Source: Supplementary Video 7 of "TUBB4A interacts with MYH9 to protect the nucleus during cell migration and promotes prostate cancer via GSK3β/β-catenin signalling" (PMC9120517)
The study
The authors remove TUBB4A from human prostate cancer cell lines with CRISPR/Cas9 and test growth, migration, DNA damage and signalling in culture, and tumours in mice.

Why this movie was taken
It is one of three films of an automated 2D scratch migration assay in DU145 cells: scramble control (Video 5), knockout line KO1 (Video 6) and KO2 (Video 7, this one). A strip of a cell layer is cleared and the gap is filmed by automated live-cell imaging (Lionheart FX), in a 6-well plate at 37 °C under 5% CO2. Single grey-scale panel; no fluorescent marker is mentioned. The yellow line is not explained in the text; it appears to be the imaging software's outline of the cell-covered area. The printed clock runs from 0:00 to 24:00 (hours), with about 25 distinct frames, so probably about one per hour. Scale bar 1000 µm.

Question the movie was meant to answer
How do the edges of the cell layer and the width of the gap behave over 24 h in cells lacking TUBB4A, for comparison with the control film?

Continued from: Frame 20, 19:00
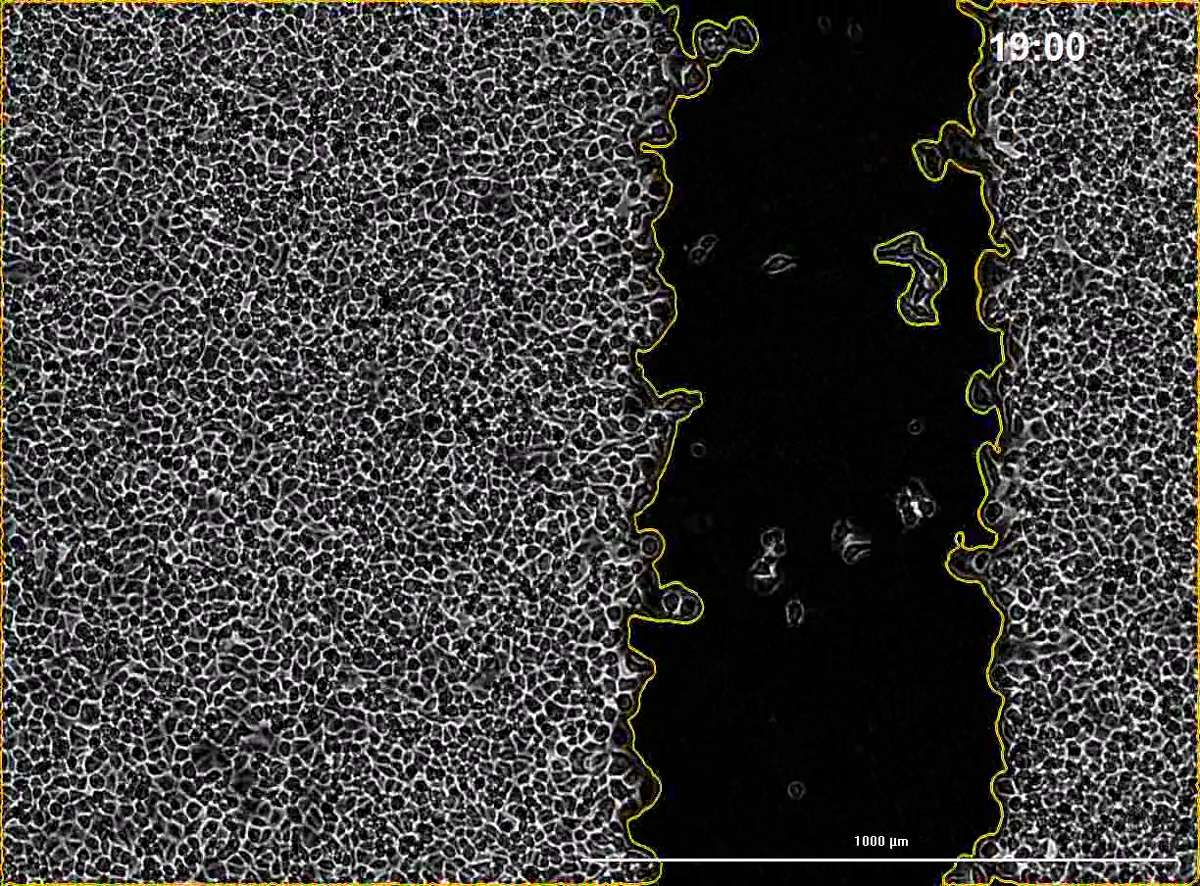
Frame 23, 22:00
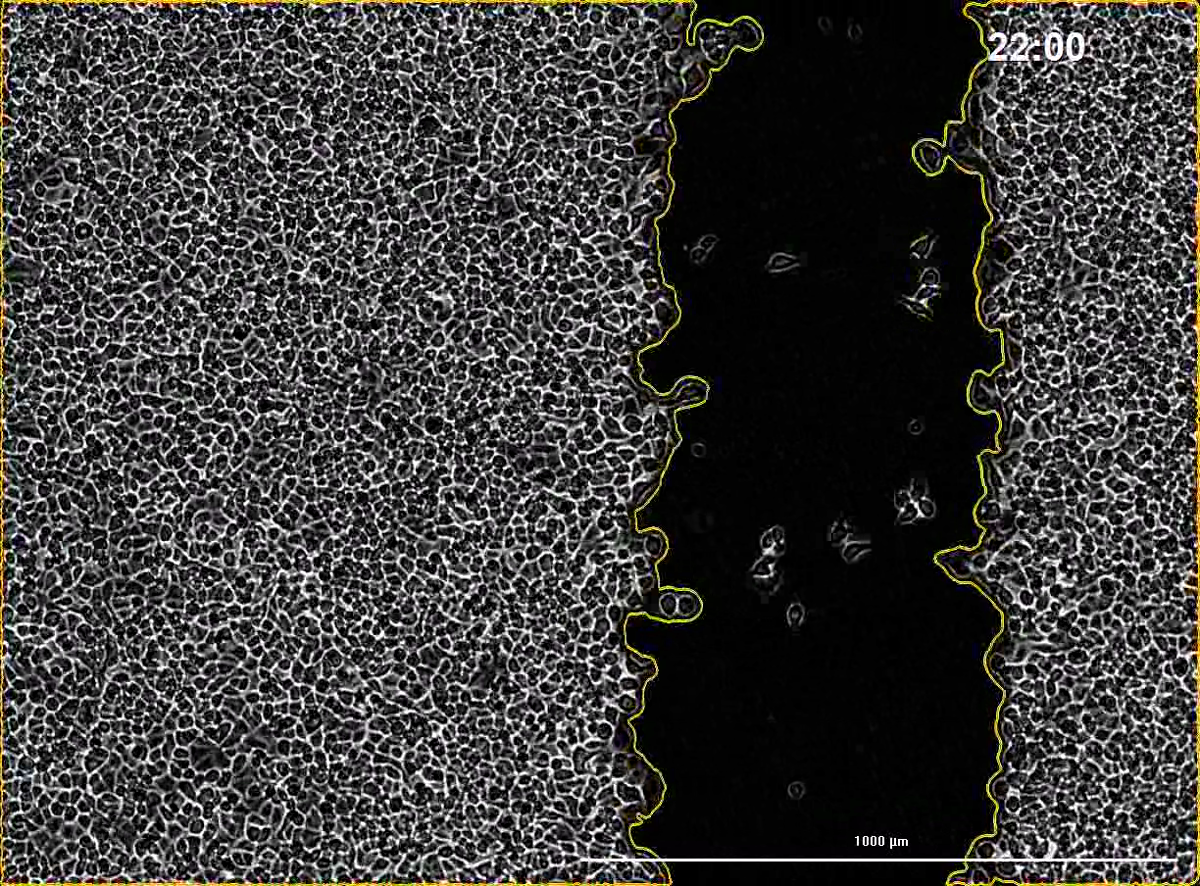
The KO2 cells swap which sites are polarised, so local gains do not add up to sheet advance: the gap is still about 530-545 µm wide through the middle, only about 5 µm less than at 19:00. The left corner, which I read as holding its direction, stalls by 20:00. Its lead cell rounds into a bulb on a narrow neck and gains only a few micrometres, so persistence there lasted a few hours rather than maturing into a leader that pulls followers.

The right-hand tongue does the opposite, withdrawing its side process by 21:00, sharpening and gaining about 15-20 µm, as if one front had won over a competing one. In other migrating cells, microtubules help stabilise such a front; whether TUBB4A loss weakens this here is a guess.

In the stray group, the upper cell rounds up at 20:00, re-spreads along another axis by 21:00 and looks separated by 22:00, without visible daughters. The cell next to it has rounded by 22:00, as it would on entering mitosis, though loss of spreading looks the same so far. The upper-right outer cell is also compact again, on a thin bridge.

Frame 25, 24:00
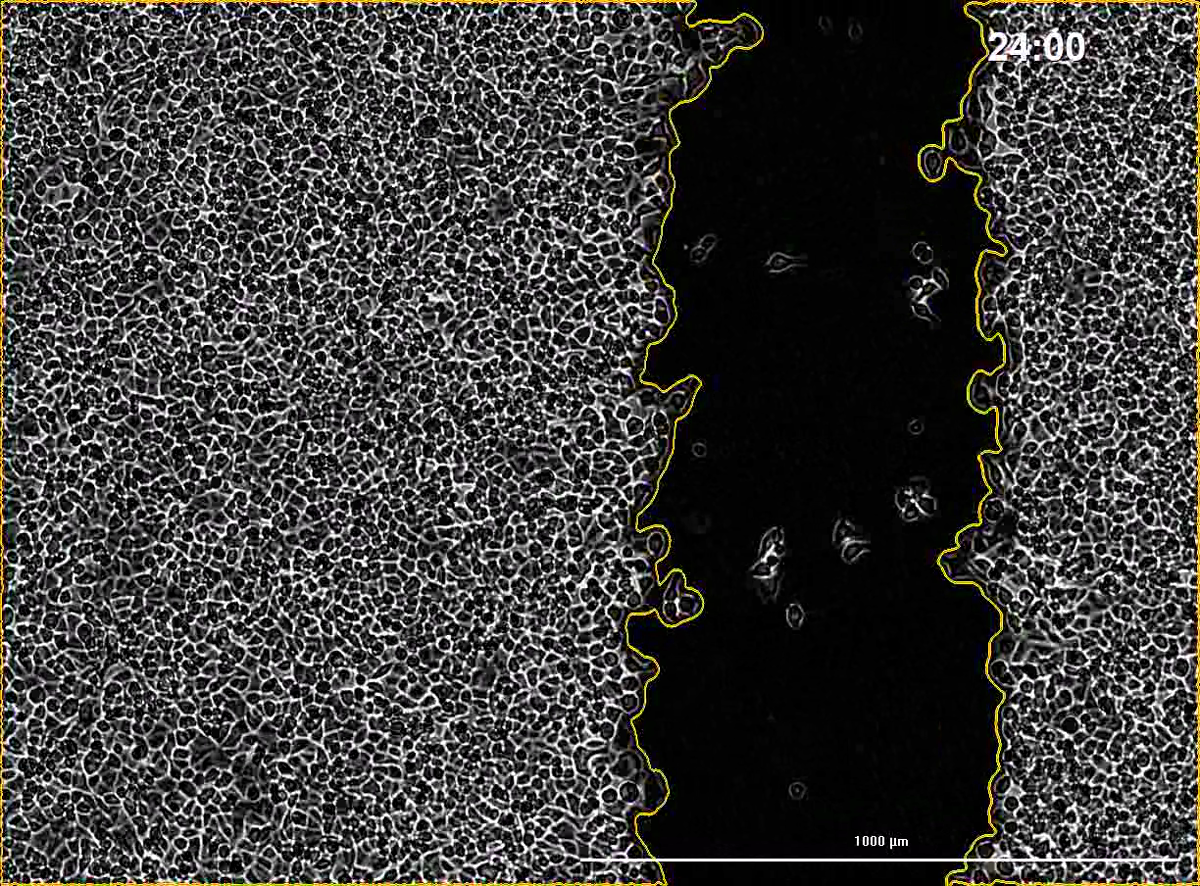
The KO2 sheet ends the 24 h with its gap wide open and its border cells still changing shape without advancing. Through the middle, the gap is about 530-545 µm wide, within measurement error of its 22:00 width. Both leading sites lose their form after 23:00. The bulb on the left re-spreads into a shorter, broader-based point, and the right-hand tongue blunts, slipping back about 10 µm as its upper shoulder widens, so its apparent win was brief.

Cells are dividing even so. In the lower left pair the cell nearer the sheet, single and round at 22:00, has split into two small round cells by 23:00, and these re-spread by 24:00 to leave three cells. In the stray group, the cell that rounded at 22:00 is replaced by two small cells at 23:00 that stand apart by 24:00, probably a second division. The upper cell there rounds up again.

Overall, the gap has closed by roughly 110-125 µm, 17-19%, or about 2.5 µm/h per margin, and most of that came before 16:00. The scramble control film closes about half of its gap in the same time. These cells adhere, spread, protrude and divide without TUBB4A, but rarely sustain travel, perhaps because polarity is short-lived or followers do not stretch out behind the front.

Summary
In a scratched DU145 sheet, border cells normally polarise into the gap, protrude, grip the substrate and draw followers after them. These KO2 cells, lacking TUBB4A, began with a gap of about 655 µm and showed a lag at 1:00. By 4:00 the left border had become shallow lobes, the gap was about 620 µm wide, and many stray cells had flattened. Closure then slowed, from 7-9 µm/h up to 10:00 to less than 2 µm/h after 16:00: the gap was about 550-570 µm at 13:00 and 530-545 µm at 24:00.

Individual cells stayed active. A left finger formed and shortened between 12:00 and 13:00. A nearby corner extended from 16:00 to 19:00, stalled, then lost its form after 23:00. The right-hand tongue repeatedly sharpened and blunted. Several outward jumps in the outline, such as the upper-right one by 11:00, were strays becoming bridged to the sheet.

Adhesion, spreading and protrusion therefore persist without TUBB4A, presumably on other beta-tubulins, but rarely add up to sustained travel. Cells also divide: clearly at the upper left margin (6:00-7:00) and in the lower left pair (22:00-24:00), and probably in the stray group (10:00-12:00 and 22:00-24:00).

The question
Both KO2 edges move only slowly and patchily, and the gap remains wide open. It narrows by roughly 110-125 µm, 17-19%, in 24 h, about 2.5 µm/h per margin; frames 0:00, 4:00, 13:00, 19:00 and 24:00 show this. Early field drift and irregular margins make these values approximate, and merged strays make covered area overstate sheet migration.

Set beside the other two films, this sheet looks impaired. The scramble control (Video 5) narrows from about 695 to 340 µm, roughly half, with both margins moving as broad fronts. KO1 (Video 6) narrows from about 570 to 475 µm, 17%, much like KO2. Two knockout lines agreeing supports TUBB4A loss as the cause, but each is a single film, the control sheet looks somewhat less dense, and no rescued cells are filmed. The films do not show the mechanism, nor how much division or survival contributes.

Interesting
1. Border cells form leading sites that last only hours, as at the left corner (16:00-24:00). Polarity may be unstable, perhaps through adhesion turnover, which microtubules help drive in other cells (PMC6182340). I am confident of the reversals, not the cause. Test: score protrusion lifetimes in control, KO and TUBB4A-restored cells, with labelled microtubules and paxillin.

2. Most strays spread by 4:00 yet stay near their places through 24:00, although they have free space. Slow travel may thus be partly cell-intrinsic, not just neighbour restraint. The sparse-plating films agree: knockout cells (Video 4) stay nearer their starting places than scramble cells (Video 3). Moderately sure; clustering and scraping damage could contribute. Test: track sparsely plated single cells, with a viability dye.

3. Followers behave differently from the control's. In the control, cells several rows behind the edge lengthen toward the gap by 8:00 and stay stretched at 24:00; in KO2 and KO1 they remain mostly compact right up to the margin. Weak transmission of polarity or pull to followers could limit the sheet, or crowding could. The contrast is clear; its cause is a guess. Test: map velocities and cell shape with labelled nuclei, match density, and block proliferation.

